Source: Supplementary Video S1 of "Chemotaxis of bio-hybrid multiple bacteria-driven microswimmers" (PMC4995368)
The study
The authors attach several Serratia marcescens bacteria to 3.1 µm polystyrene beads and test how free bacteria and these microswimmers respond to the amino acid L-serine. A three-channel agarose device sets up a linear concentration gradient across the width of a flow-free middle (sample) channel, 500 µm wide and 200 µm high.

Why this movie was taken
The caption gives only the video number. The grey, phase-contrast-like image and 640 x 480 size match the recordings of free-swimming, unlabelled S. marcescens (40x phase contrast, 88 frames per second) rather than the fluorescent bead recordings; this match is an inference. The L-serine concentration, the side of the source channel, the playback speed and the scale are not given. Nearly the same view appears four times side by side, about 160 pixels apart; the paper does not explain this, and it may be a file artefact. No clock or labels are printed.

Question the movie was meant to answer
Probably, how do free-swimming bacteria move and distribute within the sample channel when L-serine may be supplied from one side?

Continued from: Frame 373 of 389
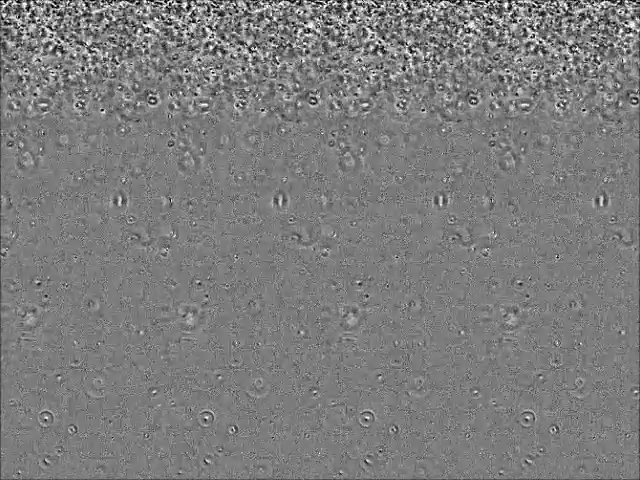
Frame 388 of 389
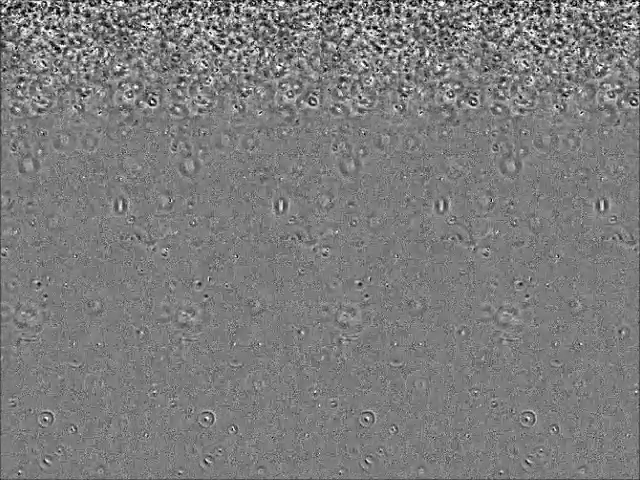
The bacteria end the movie as a dense band beside a sparse zone, but not quite as they began. This interval lasts about 0.11 s, and about 2.25 s separates it from the first note if each new picture is one frame at 88 per second. At 1.3 tumbles per second (PMC4466791) that spans about three runs. Over it the edge of the dense texture has moved outward by roughly 3% of the view's depth, mostly in the second half, while the thin fringe just beyond has lost detail. Slow outward spreading of cells would fit, although focus or compression could contribute. No stream of cells runs toward the band, so it cannot be called steady or growing; slow serine-biased drift could still escape notice, and wall trapping or uneven loading remain possible.

At the margin, the bar-like cell tilts away from parallel and then blurs among several ringed neighbours, in keeping with continued turning and focus change. Just outside, the diffuse patch gathers again into a rounded, bright-centred body, now well beyond where it first appeared, supporting one turning body or a loose cluster that has travelled outward. A second faint ring emerges nearby without a lateral path.

The long rod stays upright and creeps away from the band, still on its original course. The narrow dark body beside it shrinks to a speck with a faint halo, so its sharpening was only a brief passage near focus.

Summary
The movie's title identifies free-swimming bacteria, probably *Serratia marcescens*. This species alternates runs and tumbles much as *E. coli* does, about 1.3 tumbles per second (PMC4466791), and rising serine, sensed over time, should delay tumbling and so bias drift up the gradient.

The recording begins at frame 91, after a title, and the population is already uneven there: dense along one side and sparse elsewhere. Through frame 388 the band persists while its interior reshuffles. About a third of the file's frames repeat the one before, so the recording spans about 2.25 s if each new picture is one frame at 88 per second; the playback speed is not stated, so all times are provisional. No fast runs appear, but many bodies follow slow, steady courses. The long rod moves away from the band by about a tenth of the view's depth on a nearly straight path, too straight for Brownian motion, while its tilt wobbles. The diffuse patch also travels outward (frames 200–388), and a ringed cell travels toward the band (frames 259–347).

Within each short interval the margin looks fixed. Over the whole recording the edge of the dense texture moves outward by about 3% of the view's depth, mostly after frame 226, while the fringe beyond it thins; focus or compression could contribute.

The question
The movie answers partly. It shows distribution clearly: cells crowd along one side of the view from frame 91 to 388. It shows movement in part: individual bodies can be followed even inside the band, and they head both ways. It does not show chemotaxis as it happens. Among clearly moving bodies at the band's margin, about twice as many go away from the dense side as toward it, and none stream into the band. The band could reflect earlier serine-driven accumulation, wall trapping, oxygen- or pH-seeking or uneven loading. In the companion bead movie, sped up sixfold, signal does build up along one edge, but nothing shown says the two recordings share an orientation. Separating these causes needs the source side, a serine-free control and longer tracks.

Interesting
First, separate bodies move steadily in different directions, as the large ring and oblique body do (frames 232–318), while the long rod moves away from the band. Headings are essentially unrelated between bodies lying apart, so one flow cannot carry them. Slow swimming and layered currents both remain possible; a similar device from earlier work had an ambient flow of only about 0.4 µm/s (PMC4466791), but without a scale here the speeds cannot be compared. I am sure of the steady motion and unsure of its cause. Passive beads tracked at several depths, with a known scale, would test this.

Second, some margin cells turn with little displacement, sometimes reversing (frames 181–217), but the short rod among them is also creeping steadily outward. Firm tethering is therefore unlikely for it; thermal wobble or weak flagellar torque fits better. I am confident of the turning but unsure of the cause. Labelled flagella, compared with motor-deficient cells, would separate these.

Third, slow movement at the margin leans outward, opposite to recruitment. Cells may simply be spreading from dense to sparse regions, or swimming against a gradient whose direction is unknown. The lean held when the tracking settings were changed, but the sample is one field for a few seconds, so I have low confidence in any explanation. Tracking in three dimensions, with serine reversed or absent, would test it.

